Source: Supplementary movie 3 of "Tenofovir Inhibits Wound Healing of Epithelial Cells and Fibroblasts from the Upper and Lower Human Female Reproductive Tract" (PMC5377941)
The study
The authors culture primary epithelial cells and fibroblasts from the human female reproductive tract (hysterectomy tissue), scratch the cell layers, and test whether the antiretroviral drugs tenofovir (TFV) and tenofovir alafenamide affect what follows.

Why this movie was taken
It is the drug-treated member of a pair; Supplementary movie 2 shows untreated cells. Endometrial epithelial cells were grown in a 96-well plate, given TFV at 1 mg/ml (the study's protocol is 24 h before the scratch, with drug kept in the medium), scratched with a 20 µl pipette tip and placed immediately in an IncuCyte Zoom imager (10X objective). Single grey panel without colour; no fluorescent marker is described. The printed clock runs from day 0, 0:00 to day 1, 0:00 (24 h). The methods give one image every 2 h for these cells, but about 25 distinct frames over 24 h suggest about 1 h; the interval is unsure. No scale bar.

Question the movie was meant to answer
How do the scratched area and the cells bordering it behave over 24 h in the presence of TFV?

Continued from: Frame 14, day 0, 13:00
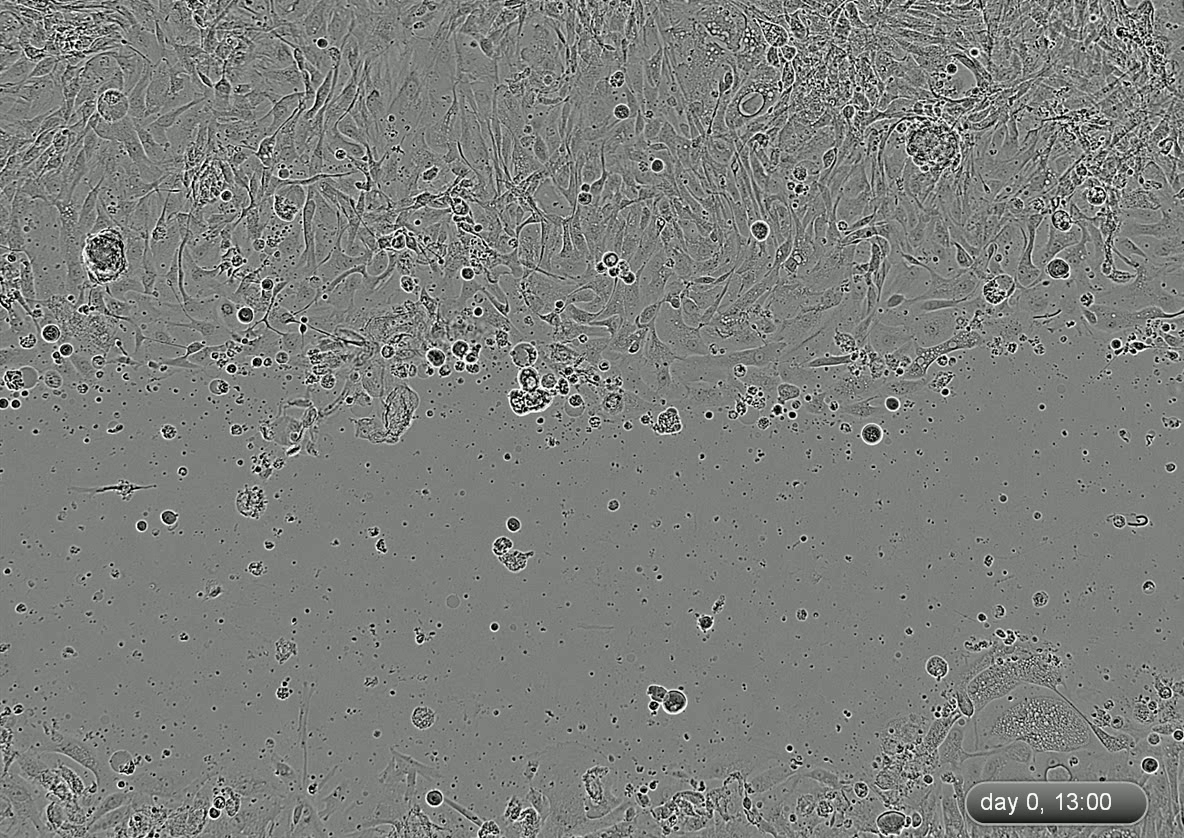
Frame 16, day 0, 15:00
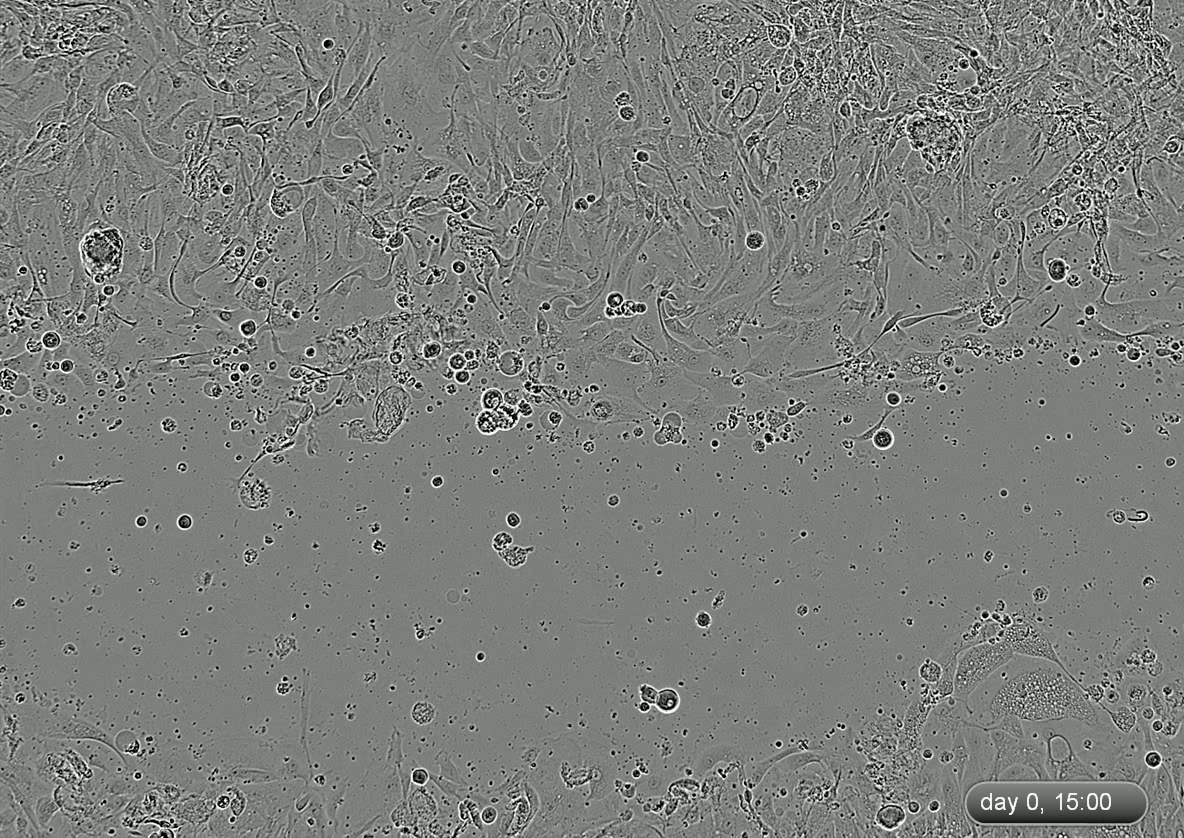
The TFV-exposed border cells are still closing the wound, now with cells spreading beneath and beyond the rounded ones. After a small field drift is discounted, the middle and right margin gained roughly a fraction of a cell width to one cell width. A flat cell with a visible nucleus now occupies the middle edge, and cells on the right are drawn out along it, consistent with continued traction and tension.

The bubbly cluster moved sideways as well as outward, so it is probably carried on moving cells and not simply pushed ahead. The translucent material barely shifted, which fits debris resting against the margin. Beside it, a slender cell has reached toward a granular body in the gap, and another sends out an arm beside a round cell on the right. The blebbing cell ahead of the middle margin has raised smooth blisters, favouring membrane failure. The rounded cell behind the right margin is still single two hours on, which makes lost adhesion likelier than mitosis.

Across the gap, the domed front again pushed forward, and its granular cap is stretched thinner over it, so spreading still outpaces contraction there. The loose spindle again slid along its axis, confirming persistent migration in at least this one cell.

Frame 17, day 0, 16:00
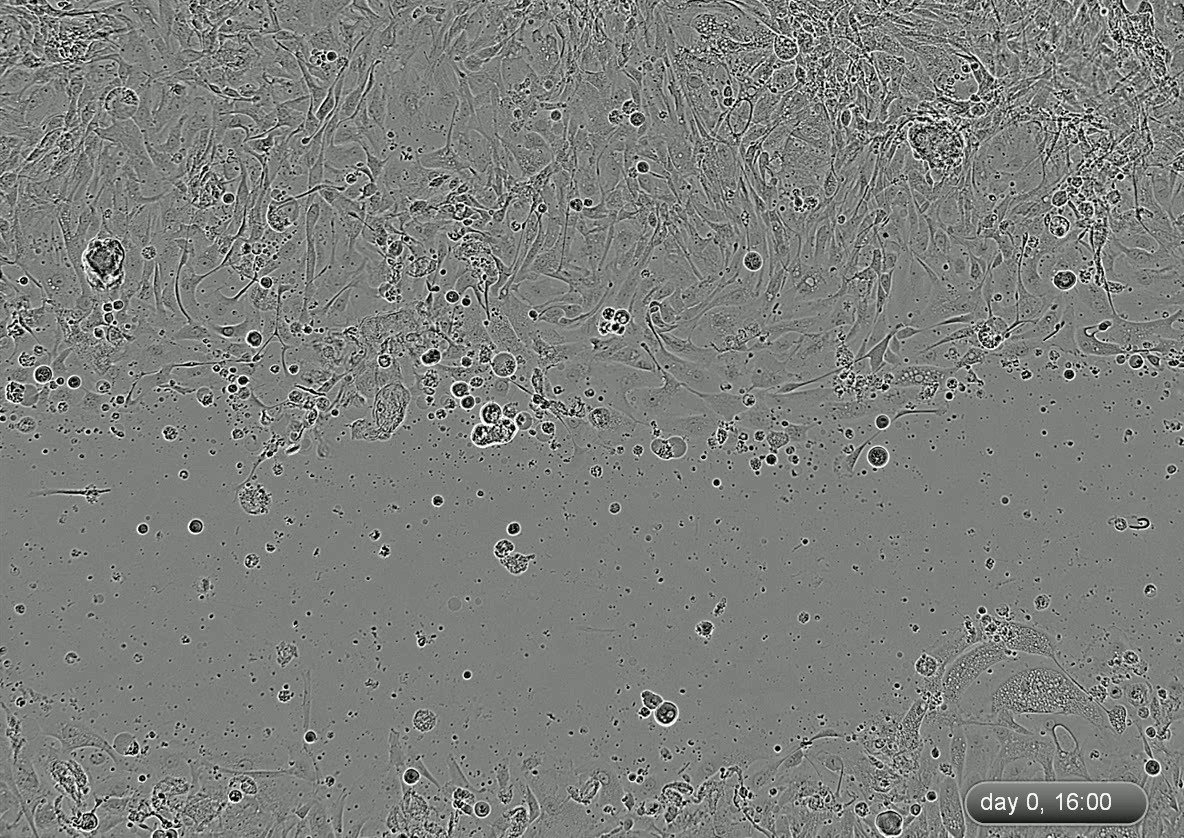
The TFV-exposed border cells keep pulling forward, now more unevenly. The whole field drifted toward the gap, and once that is discounted the bubbly cluster and several rounded cells along the middle and right gained only a fraction of a cell width, while the flat nucleated cell beside them barely moved. The loose cells may therefore be carried faster than the attached front itself advances. The left clump edged forward; the deeper right one did not.

On the left, slender border cells have lengthened and joined with a branched neighbour into one nearly continuous strand, probably under tension along the edge. On the right, a cell has thrown out a long sideways process beside its round neighbour, so some leaders are probing along the margin.

The translucent material slipped back slightly relative to the substrate, fitting a loosely attached flap. Small round bodies that had lain against the underside of the left clump now sit clear of it, so the clump may be shedding cells. Across the gap, the domed front gained slightly, and the loose spindle again slid along its axis.

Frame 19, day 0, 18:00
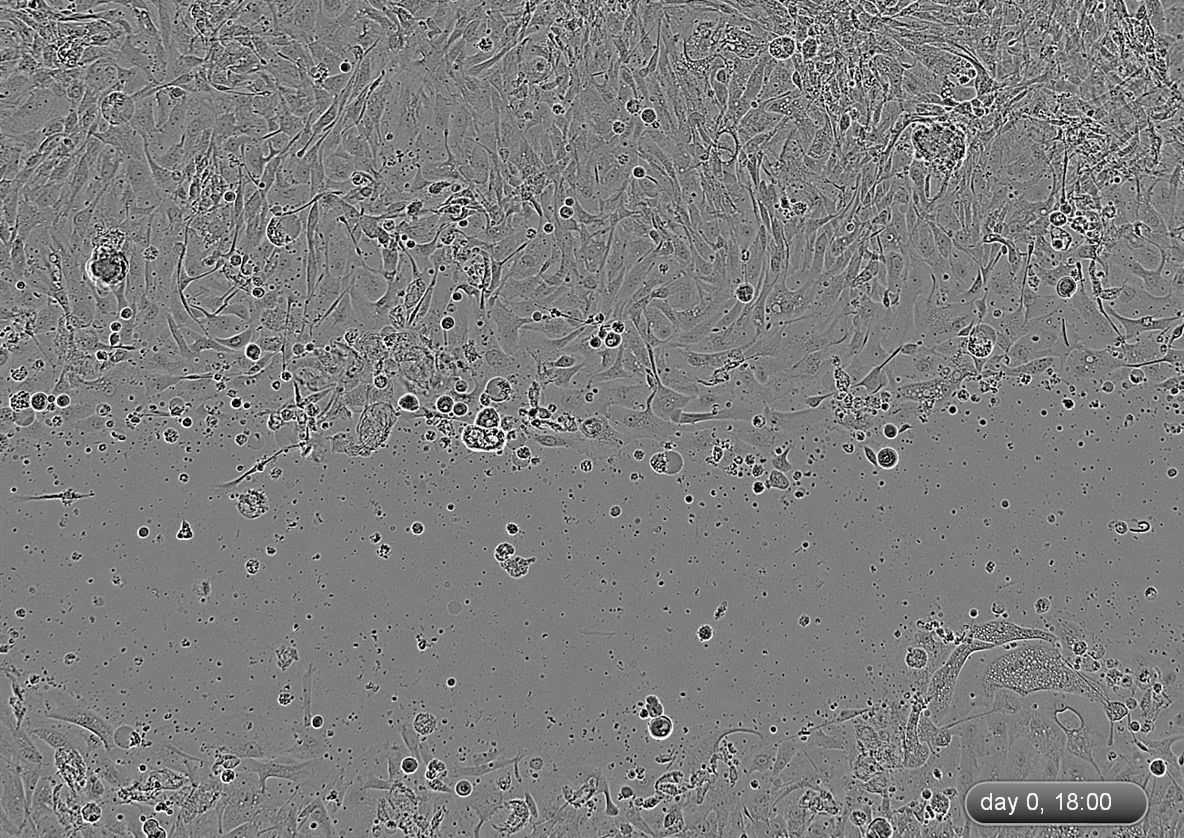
The TFV-exposed border cells are still advancing slowly on both sides, but through short-lived individual probing more than a broad forward move. After a small field drift is discounted, flat cells along the main margin gained only a fraction of a cell width. On the left, a slender cell has stretched into a long spindle angled into the gap, its rear still touching the margin, which suggests a leader pulling against its neighbours. The long sideways process on the right was withdrawn within an hour, so it was exploration without lasting grip. The translucent flap slid outward again, fitting loose attachment.

Across the gap, the granular cell behind the cap moved out and closed on it while the cap became shorter and thicker, so spreading no longer clearly outpaces contraction there. Nearer the middle, another cell has spread a smooth, curved front, consistent with a new lamellipodium.

The loose spindle keeps sliding. Its round neighbour became a small lobed cluster, probably dying by fragmentation, though division is not excluded.

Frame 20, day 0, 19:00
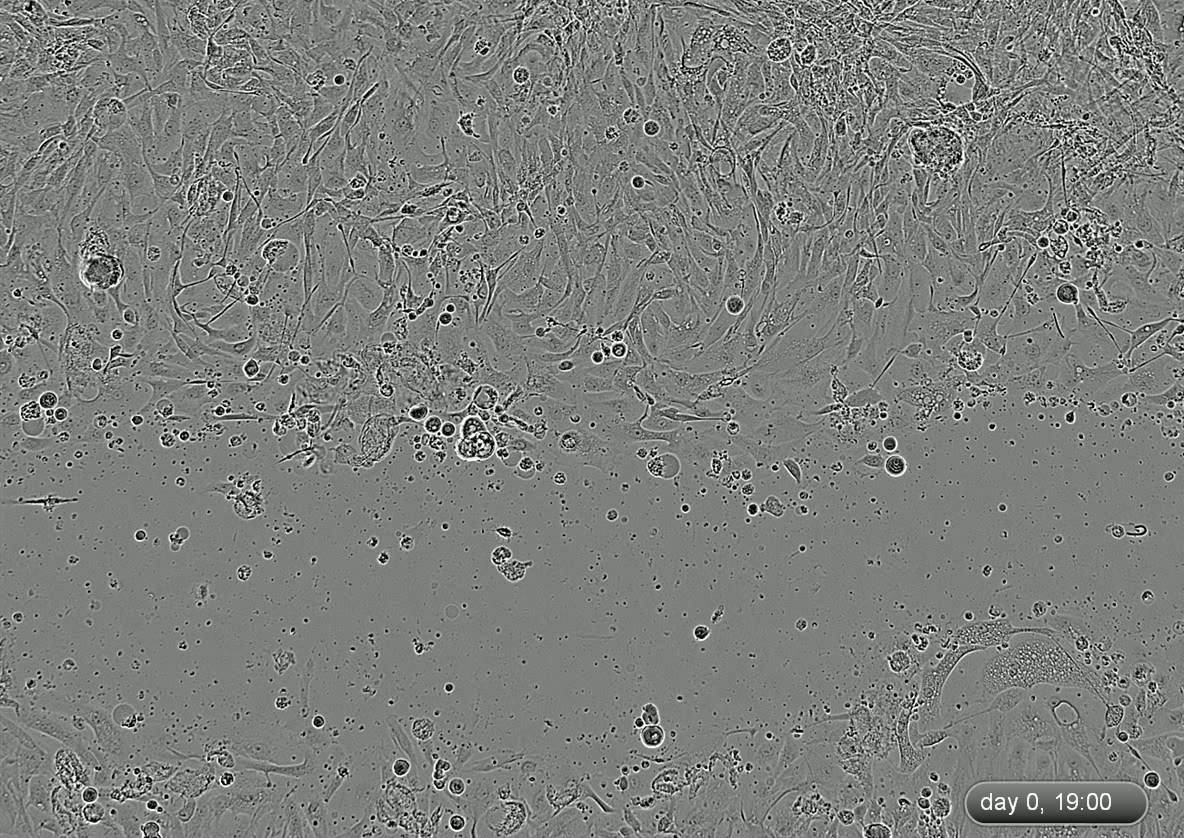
The TFV-exposed border cells keep probing without holding much of what they reach, so the main margin gains only a little after a small field drift is discounted. The slender leader on the left has lost its long forward arm, leaving a short spindle at the edge. The granular body ahead now carries extra bubbly material and a faint side process. The front probably lost its grip or collapsed there, while tension drew the rest back, so its earlier pull brought no lasting advance.

Several rounded cells near the middle moved outward, but the bubbly cluster did not, and both clumps behind the edge stayed nearly still. Deeper in the layer, a dark, spiky cell has appeared, either shrinking and dying or settled debris. In the middle of the gap, a small round cell that had lain still since the scratch has flattened into a short spindle, so late re-attachment remains possible.

Across the gap, the granular cell bulges outward again while the cap shifts sideways and its right limb thins, so spreading is once more stretching the arch. The smooth curved front nearer the middle is no longer distinct, suggesting a transient protrusion. The loose spindle keeps sliding.

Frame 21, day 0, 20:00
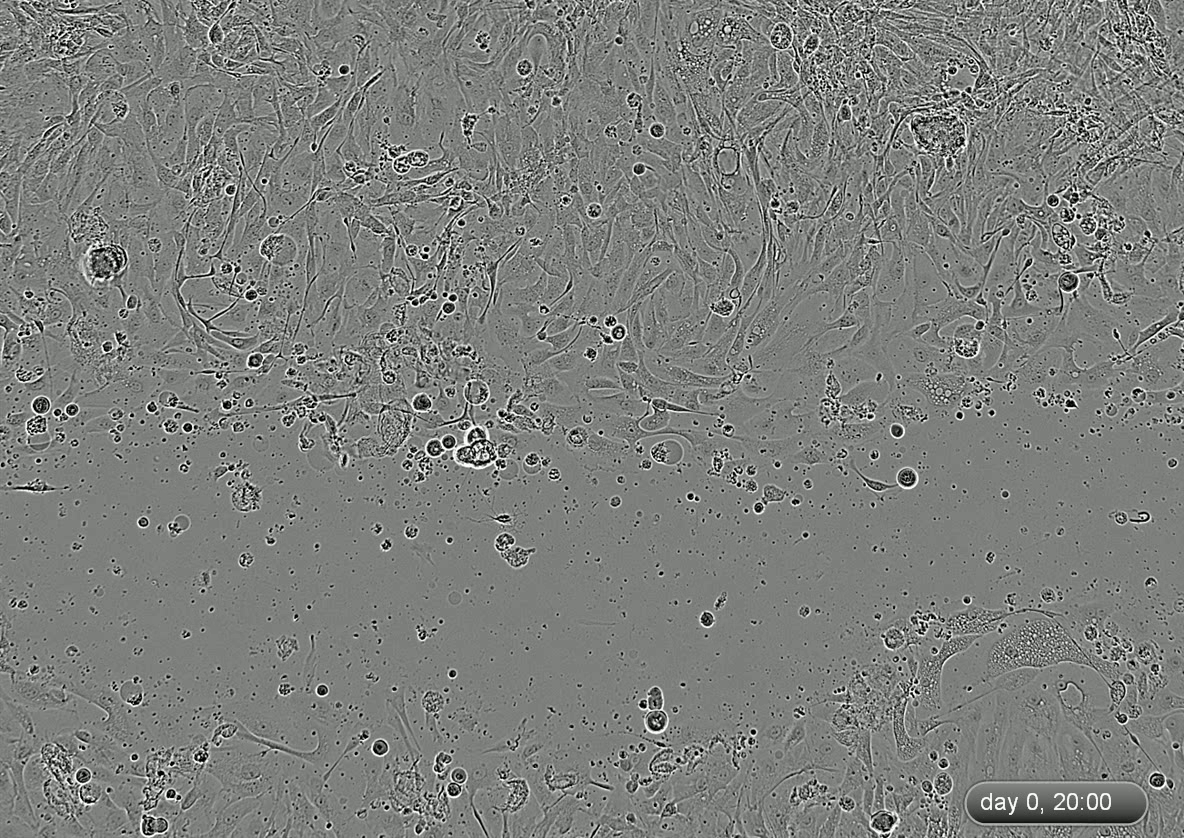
The TFV-exposed border cells regain some ground this hour, in a local push more than a uniform advance. The field drifted back; relative to marks in the gap, the bubbly cluster jumped outward by roughly a cell width, while a flat cell nearby gained only a fraction and a blistered round cell beside it almost nothing. On the right, a short spindle has become a long-tailed cell touching a round neighbour, and both moved clearly into the gap, leaving a second round cell behind. That fits a leader gripping ahead and stretching its rear, with the round cell towed or pushed. A long process just behind that edge has been withdrawn, so probing remains transient.

The cell that flattened in the middle of the gap now sends out several hair-thin processes, which makes live re-attachment likelier than collapse. The left clump edged forward and the deeper right one stayed put, so followers still respond unevenly.

Across the gap, the granular cell hardly advanced but became more peaked as the cap shifted sideways, consistent with tension reshaping the arch. The loose spindle keeps sliding along its axis.

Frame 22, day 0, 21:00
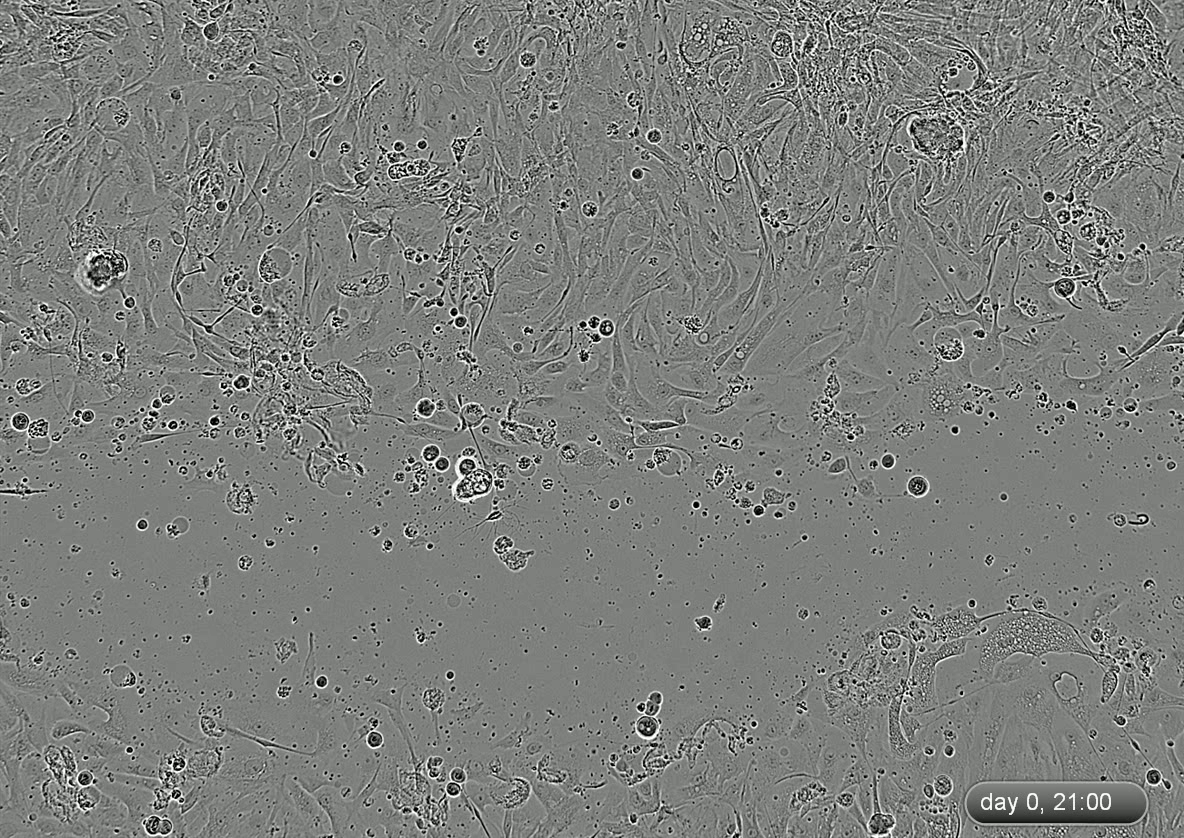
The TFV-exposed border cells advance mainly in local jumps, with the flat front gaining less. After a slight drift is discounted, the bubbly cluster moved outward by more than a cell width, while two round cells beside it, flat cells nearby and the blistered cell gained a fraction. A thin strand now spans between the cluster and a round cell behind it, so the cluster is probably tethered to the margin as it is pulled or slides forward.

On the right, the leader exchanged its long tail for a flatter, angular shape, and the round cell left behind earlier caught up. That fits rear release followed by respreading.

The translucent flap folded back over the left margin within the hour, burying part of the thin strand there. Loose material being displaced explains this better than sheet retreat.

The left clump edged forward again; the right stayed put. Across the gap, the granular cell bulged forward and its cap shifted sideways. In mid-gap, the newly attached cell keeps spreading its thin processes, while the loose spindle slid farther, partly leaving view.

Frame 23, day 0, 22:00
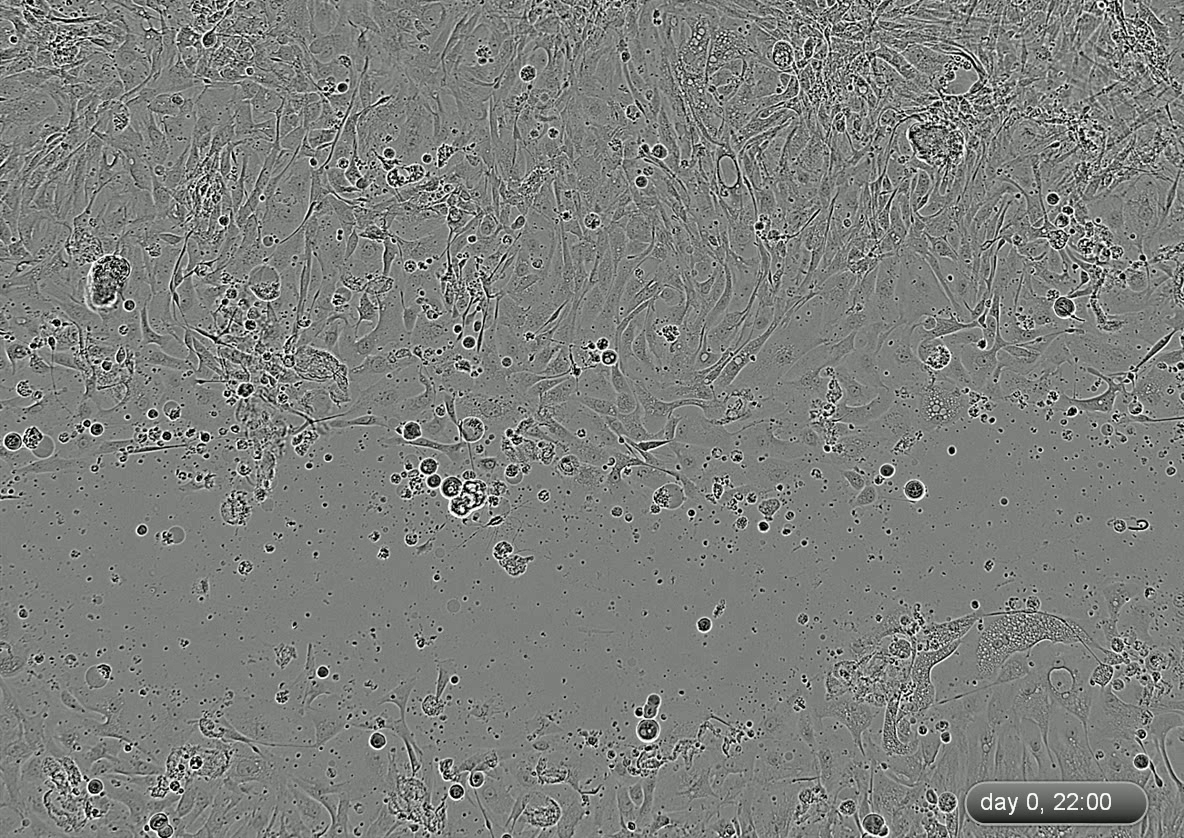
The TFV-exposed border cells make a clearer advance this hour, strongest in the middle. After a small drift toward the gap is discounted, the blistered round cell that had lagged jumped outward by more than a cell width, and flat cells behind it stretched into the ground it crossed. That fits cells towing or carrying it. The bubbly cluster gained less than a cell width, so the local jumps shift from place to place. On the left, a thin, flat front has spread, consistent with a lamellipodium. On the right, the leader advanced a little while the farthest round cell stayed put.

The translucent flap swung sideways, exposing a branched cell joined to an elongated neighbour, which supports loose material having covered the border rather than retreat.

The left clump stretched toward the gap into a longer, two-lobed mass, as would happen if its front were pulled faster than its rear; the right barely moved. Across the gap, the granular cell narrowed and became more concave while its cap elongated, probably under tension without net advance. The loose spindle is no longer in view.

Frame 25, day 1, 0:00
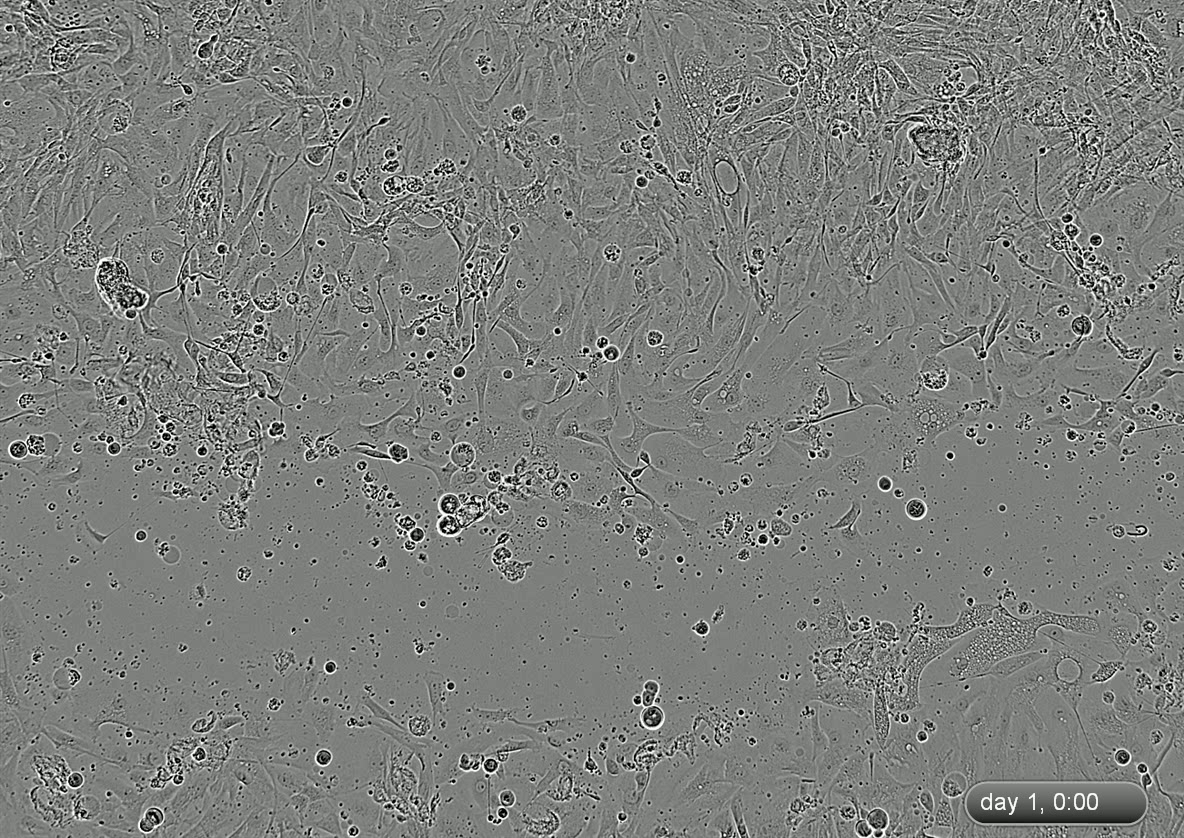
The TFV-exposed border cells are still migrating as the movie ends, but the wound remains open. After a small drift toward the gap is discounted, the bubbly cluster and rounded cells along the middle gained up to about a cell width. Several loose-looking round bodies overtook the cluster, so they are probably slipping past it as well as being carried. A branched cell beside them stretched long arms into the gap, consistent with traction. The blistered cell is no longer distinct there, only small bubbles, perhaps after rupture. On the right, the leader moved out as a spiky cell with little visible contact behind.

The two-lobed left clump swung its leading lobe sideways and now meets an arm of a branched neighbour, suggesting tension between them; the right did not advance. The translucent flap slid sideways again.

Across the gap, the arching cap's thin limb became a broad granular arm, so spreading has resumed.

TFV at this dose therefore permits sustained, patchy crawling; whether it slows closure or causes the cell death requires the untreated pair.

